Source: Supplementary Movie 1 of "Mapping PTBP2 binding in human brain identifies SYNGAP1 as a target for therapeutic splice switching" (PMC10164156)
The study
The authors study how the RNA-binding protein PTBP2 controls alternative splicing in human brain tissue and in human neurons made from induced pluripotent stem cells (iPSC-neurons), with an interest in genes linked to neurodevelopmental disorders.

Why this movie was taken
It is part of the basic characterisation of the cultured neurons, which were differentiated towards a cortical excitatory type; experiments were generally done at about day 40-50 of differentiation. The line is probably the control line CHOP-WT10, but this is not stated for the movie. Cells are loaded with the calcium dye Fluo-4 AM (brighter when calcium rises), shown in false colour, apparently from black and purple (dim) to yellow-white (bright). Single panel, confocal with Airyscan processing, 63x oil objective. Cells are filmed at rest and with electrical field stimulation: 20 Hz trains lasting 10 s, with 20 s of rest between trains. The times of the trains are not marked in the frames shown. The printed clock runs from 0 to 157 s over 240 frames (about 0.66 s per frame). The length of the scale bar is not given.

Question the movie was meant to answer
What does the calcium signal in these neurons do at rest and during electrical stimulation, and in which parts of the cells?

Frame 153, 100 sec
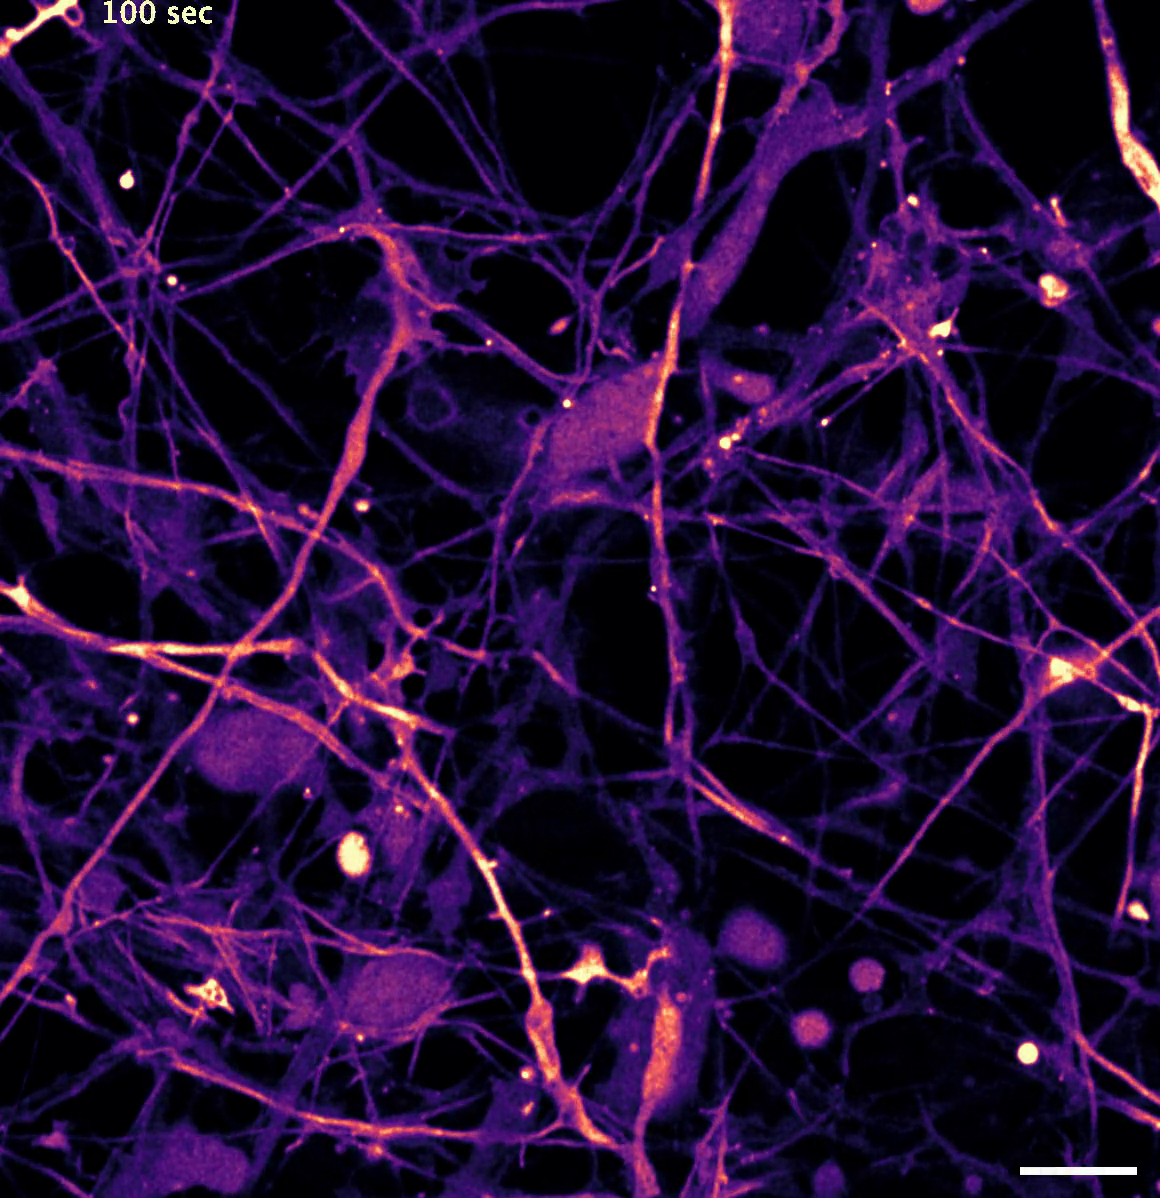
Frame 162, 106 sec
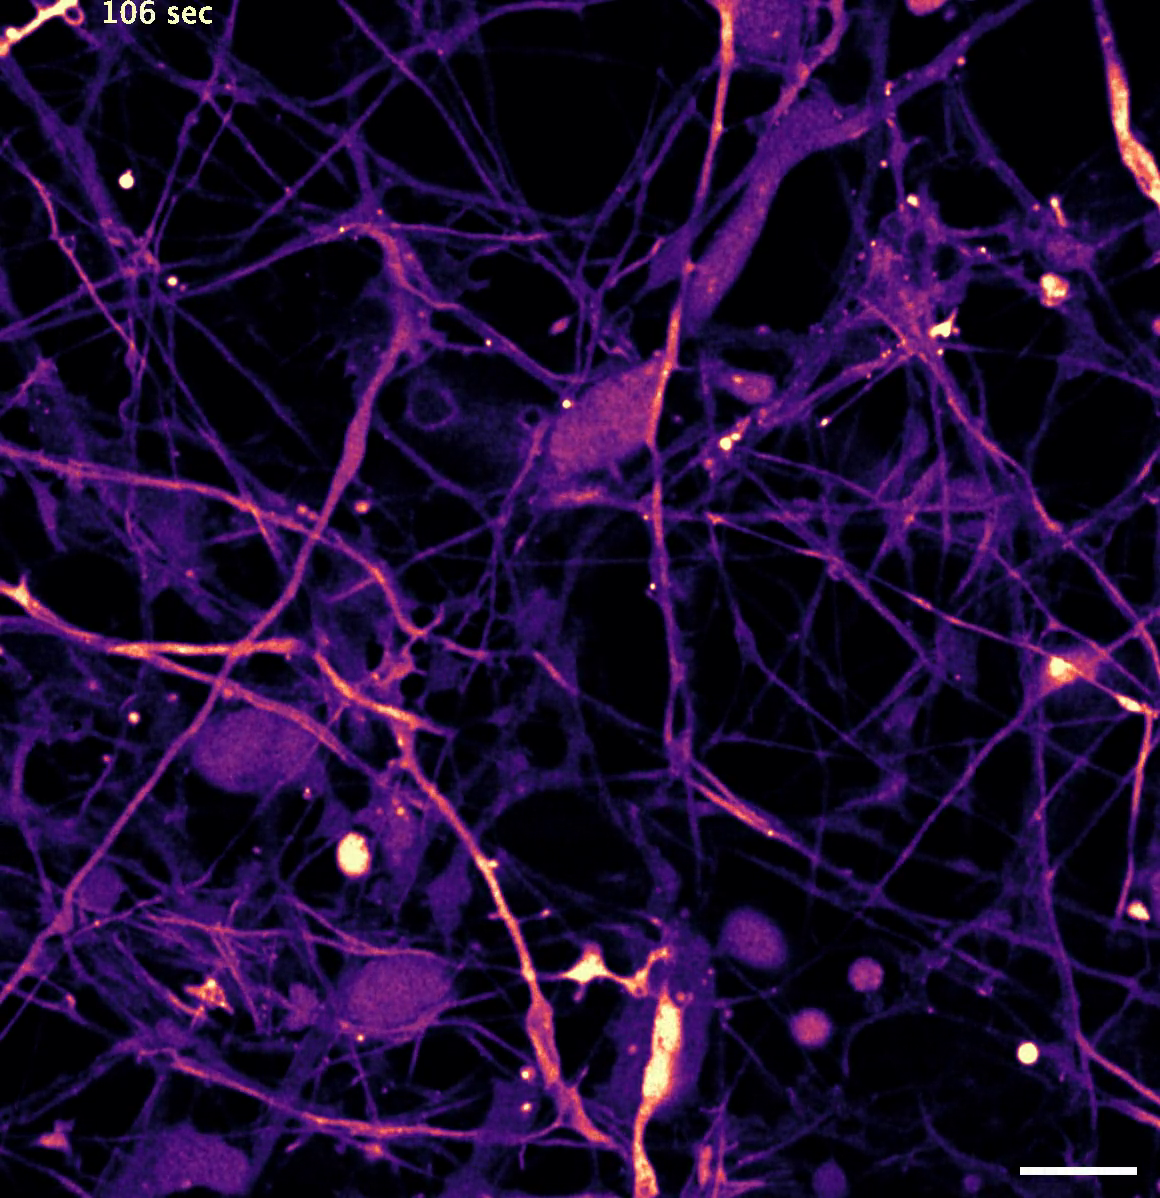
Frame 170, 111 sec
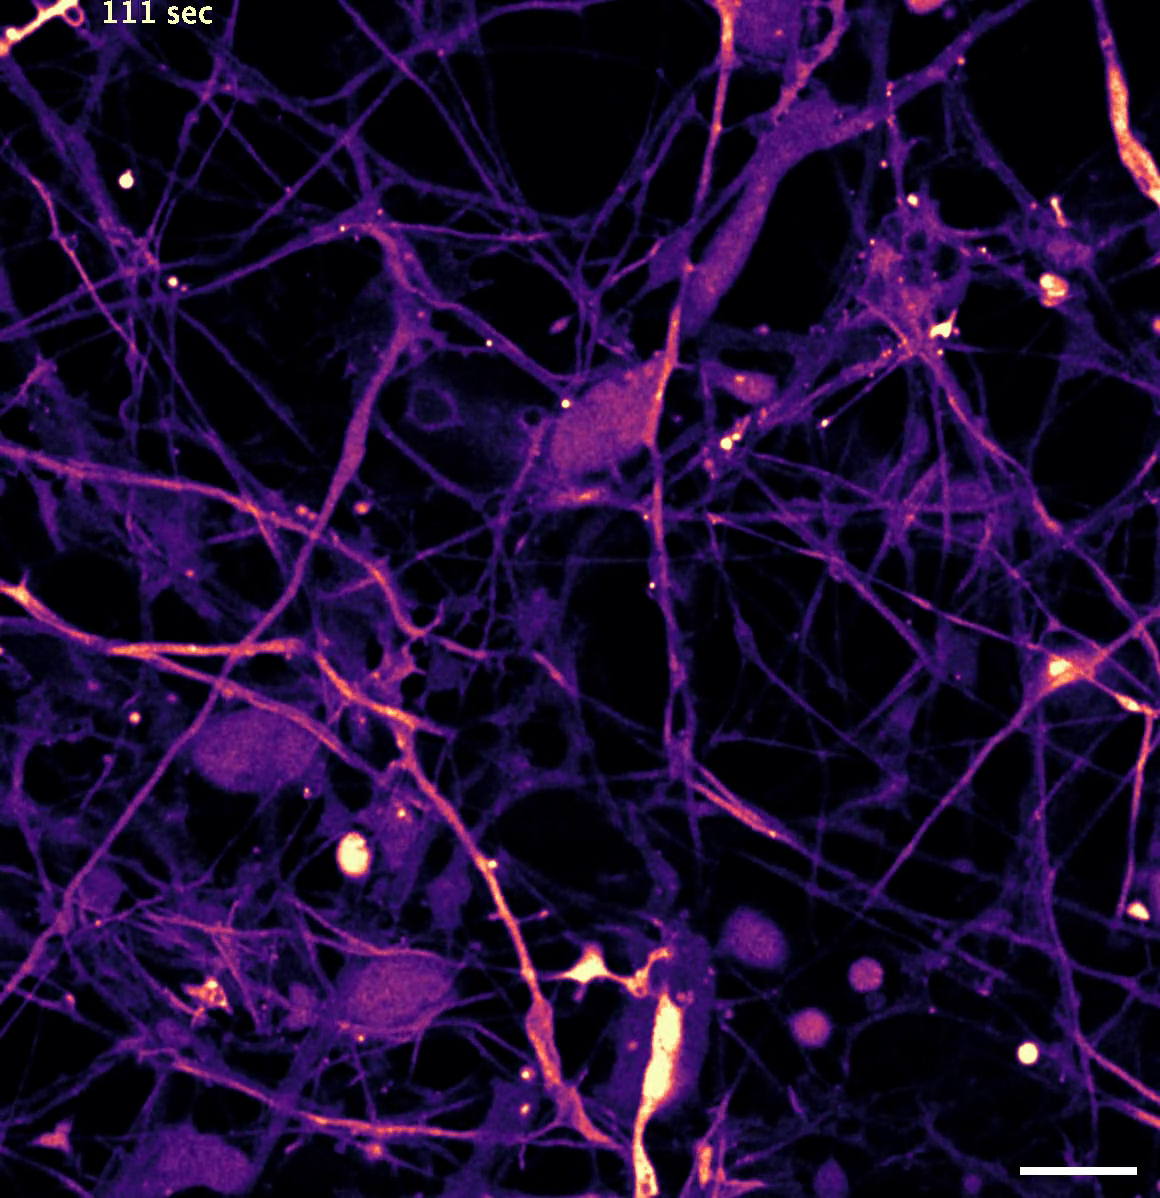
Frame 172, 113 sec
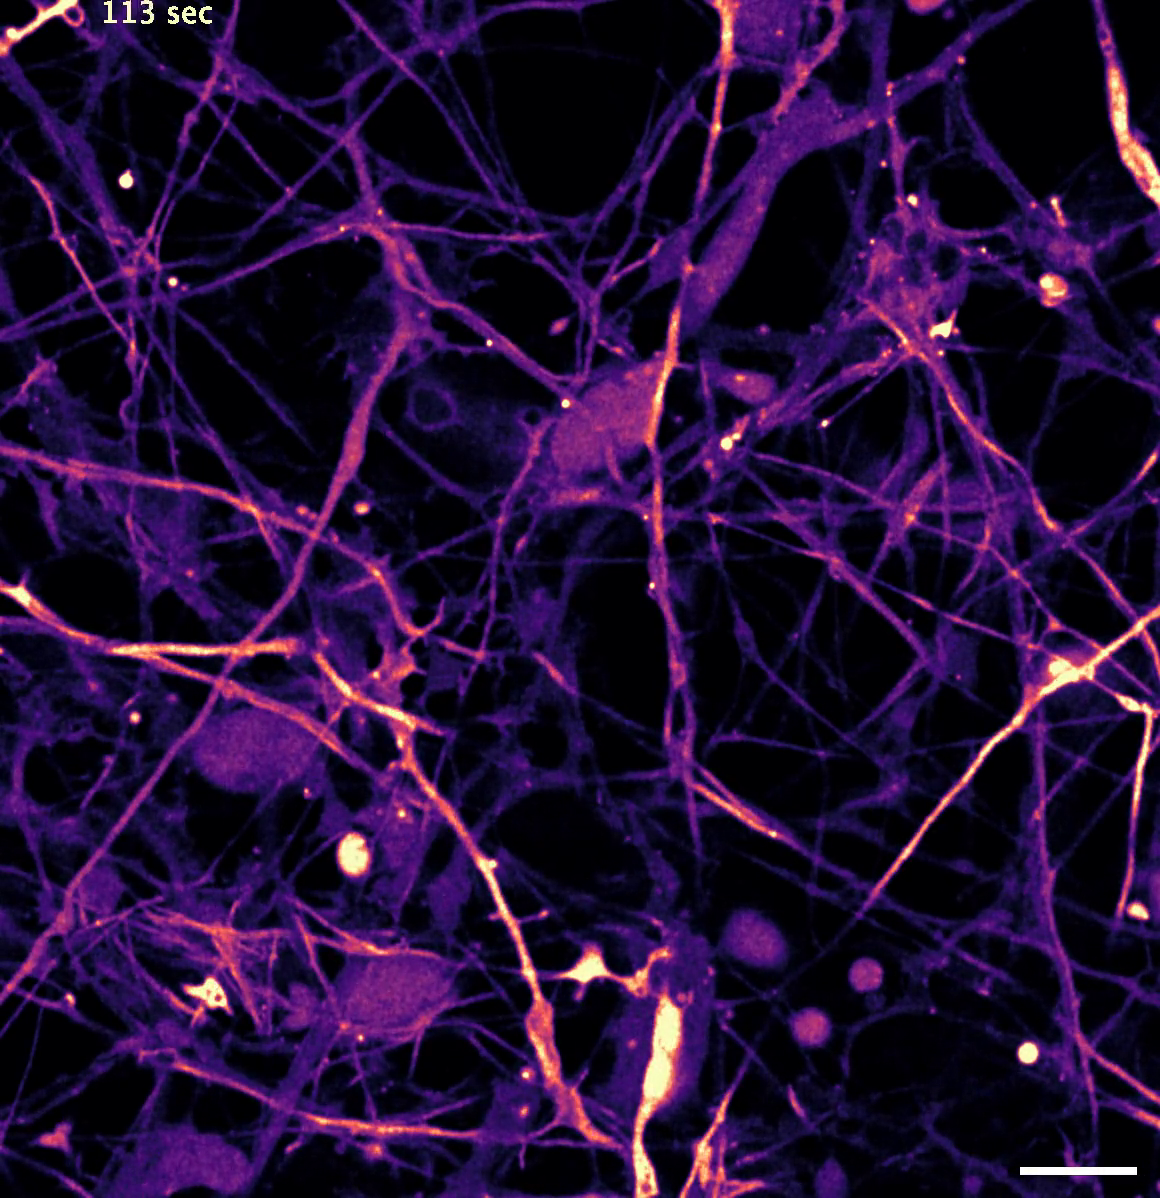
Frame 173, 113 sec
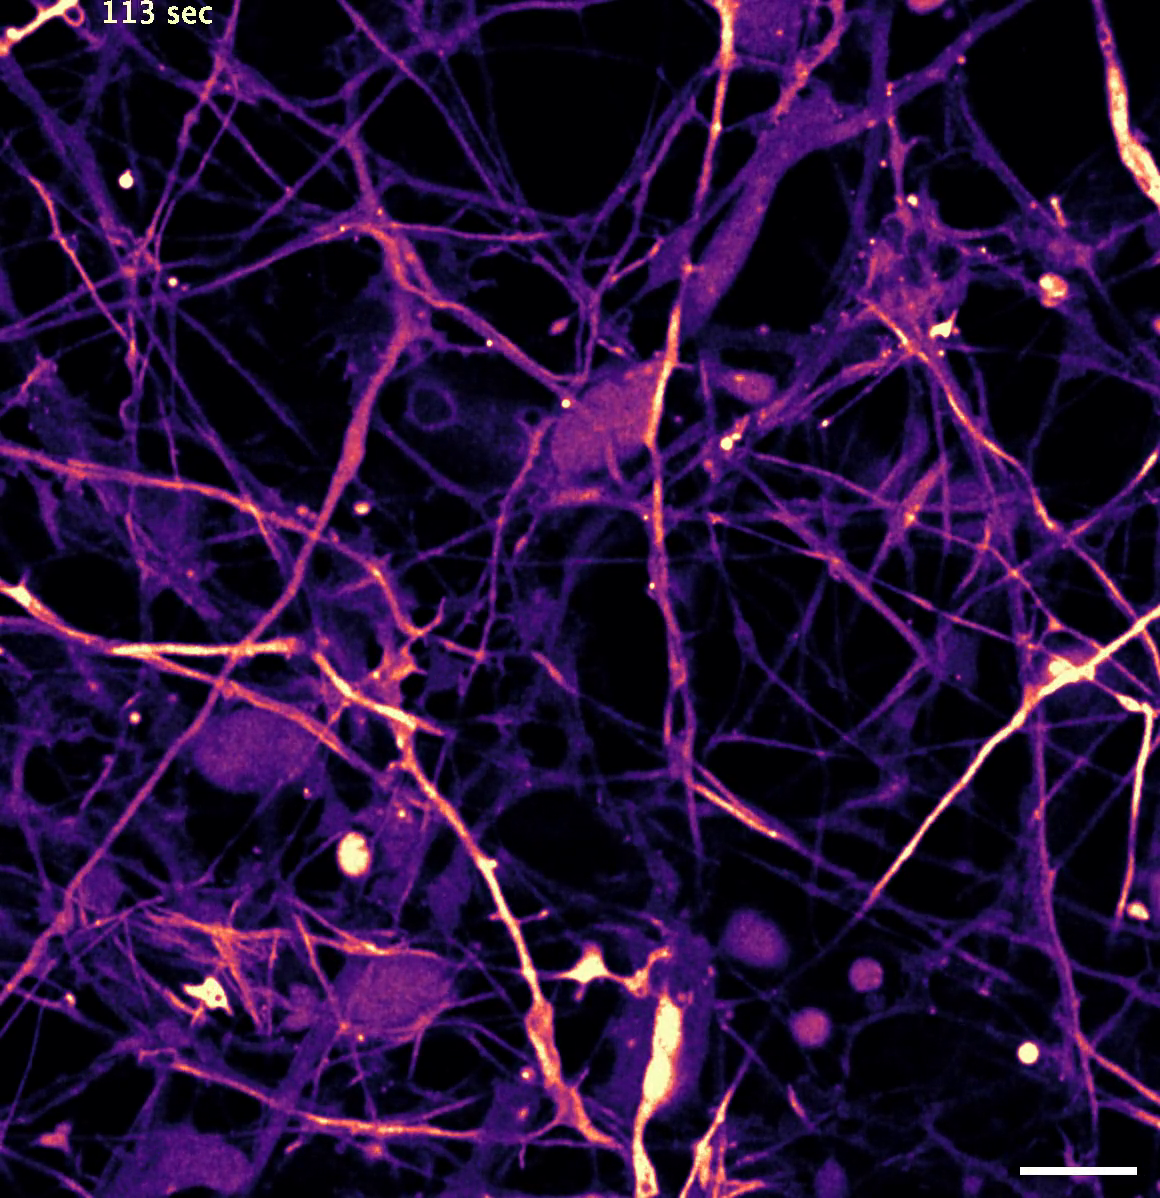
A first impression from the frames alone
A cell-shaped compartment lights up in sequence and then stays near maximal calcium for about a minute, outlasting all stimulation. Seen: nearly invisible before about 91 s, the triangular body and curved process brighten first. The elongated compartment follows about 3 s later, then the exit process, and all stay near display saturation to 157 s through one more train and 36 s without a train. No responding neurite behaves this way, and the exit process shows dark, vacuole-like gaps. Known: spike-driven calcium falls once spiking stops, and spikes cross such distances in milliseconds. Inference: a regenerative store-release wave followed by store-operated entry in a thin glial or precursor cell, or a thin neurite entering calcium overload (a calcium plateau, or the start of degeneration).

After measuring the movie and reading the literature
One thin structure lights up late, stays bright
In one film of human neurons given repeated electrical trains, one faint, thin, branching structure filled with calcium part by part around the end of the third train and stayed bright to the end while the neurites faded; its cell type and the cause are untested.

Not tested, and not testable here: what kind of cell this is, what set it off, and whether it recovers. There is one film and one clear structure.

Human neurons grown from stem cells were given bouts of electrical stimulation; four can be read from the whole-field signal. Most neurites brighten in each bout and fade after it. One structure near the bottom behaves otherwise. A faint triangular body, a curved process and a long flat compartment over a dim soma show no step at the second bout beyond a slight one in the near curved process. They begin to rise late in the third bout, climb steeply as it ends, and stay bright through the fourth and beyond.

The filling is ordered. Triangle and curved process come first, almost together; the compartment follows within one to two seconds, then the exit process. The average pace is about 5 µm/s, while a responding neurite has no ordered delay. But the upper half of the compartment fills nearly at once, so this is filling in steps rather than a clean wave. The exit process also rose at the second bout, perhaps because a neurite runs into it. These two results weaken the first reader's picture of a wave through a previously silent cell.

At the end the structure keeps a median 87% of its rise, against 13% for responding neurites. The exit part dims late, within the range of fading static cells. The image did not shift and the neighbours did not change.

A scan of the field gave six regions that brightened after the third bout. One was the clock, one a moving granule, one unconvincing, and one an overlapped patch beside the structure. That leaves the structure and one small object about 50 µm away. The latter rose over the same seconds, but it moves and its brightness dips, so it is a hint of a shared cause and no more.

The best reading is a slow calcium rise and plateau in a thin glial or precursor cell, about even odds. Calcium overload in a stressed cell is close behind. Dark gaps in the exit process are real; swelling, beading or dye loss did not follow.

The paper does not discuss it. Its Supplementary Fig. 1c shows the bright structure in the 'E-stim' picture, and its average plot has no lasting part. Astrocytes in human cultures are known to follow neurons after electrical stimulation. What is left as new is one stepwise, lasting case.

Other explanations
1. Calcium overload from field stimulation, light or dye stress in a fragile cell or neurite, about 38%. For: long plateau without recovery; round dark gaps in the exit process. Against: no swelling, beading, lysis or dye loss by the end (width 27 px at frame 161 and 25 px at 236 at the top). Triangle area at a fixed threshold grows 846 -> 959 px, which brightening alone could give. Overload can occur in glia, so this overlaps the best reading.

2. Neuronal process with a long plateau, about 8%. For: a thin train-locked neurite abuts the left corner of the triangle; exit parts rose at train 2. Against: compartment did not step up at trains 1-2; spread takes seconds.

3. Movement into focus or drift, about 3% for the main structure. Against: zero shift, steady neighbours, faint outline beforehand, graded order. For the lower-left object it remains a real possibility.

4. Display or splice artefact, <1%. Clipping hides the true peak and any small response to train 4.

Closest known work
Nearest: PMC3342170 (opened, passages). Human NT2-derived neurons and astrocytes with Fluo-4: electrical stimulation evokes TTX-sensitive rises in neurons and in nearby astrocytes, and astrocytes carry calcium waves. Same: human culture, stimulation, secondary rise in non-neuronal cells. Left as new: one structure filling part by part around a later train and holding a plateau of tens of seconds; cell type unknown here.

PMC11089000 (opened, passages): mouse astrocytes, process-to-soma spread over seconds, conditional. Differs: in vivo, identified cells, no such plateau in the passages read.

PMC5585307 (opened, passages): store-operated entry in optic nerve glia with Fluo-4, cited there for the sustained phase of glial signals. Differs: drug and ion changes.

PMC9007940 (opened, passages): human oligodendrocyte precursors, agonist-evoked oscillating calcium.

PMC10060658 (opened, passages): electrically evoked slow oscillations in iPSC astrocytes recorded with electrode arrays, not by imaging.

PMC4547083 (opened, passages): excitotoxic calcium in dendrites and soma, with delayed deregulation as background.

Abstracts only: PMC9313431, PMC9604026 (delayed calcium deregulation). A search for field-stimulation plateaus in astrocytes returned electroporation papers, none on this.

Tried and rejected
Drift and repeated frames: rejected. Late spot at (108,11): printed clock. Spots near (505,870), (521,1110) and (513,1121): bright granules that move or detach, dropped. Spot at (891,255): not convincing, dropped. My earlier claim that the first reader had the order wrong: withdrawn; triangle and curved process are within 0.4-0.7 frame. My earlier claim that all parts ignored trains 1-2: withdrawn for the exit process. My earlier claim of an independent second cell that stays bright: narrowed, because it moves and dips. Smooth wave through the compartment: not supported in its upper 9 µm. Swelling or beading: not found. Response of the plateau to train 4: far curved process -1.0; elsewhere still rising or clipped, cannot tell. A check produced no output and was rerun. An automatic half-maximum outline of the lower-left object included neighbouring neurites and was not used.

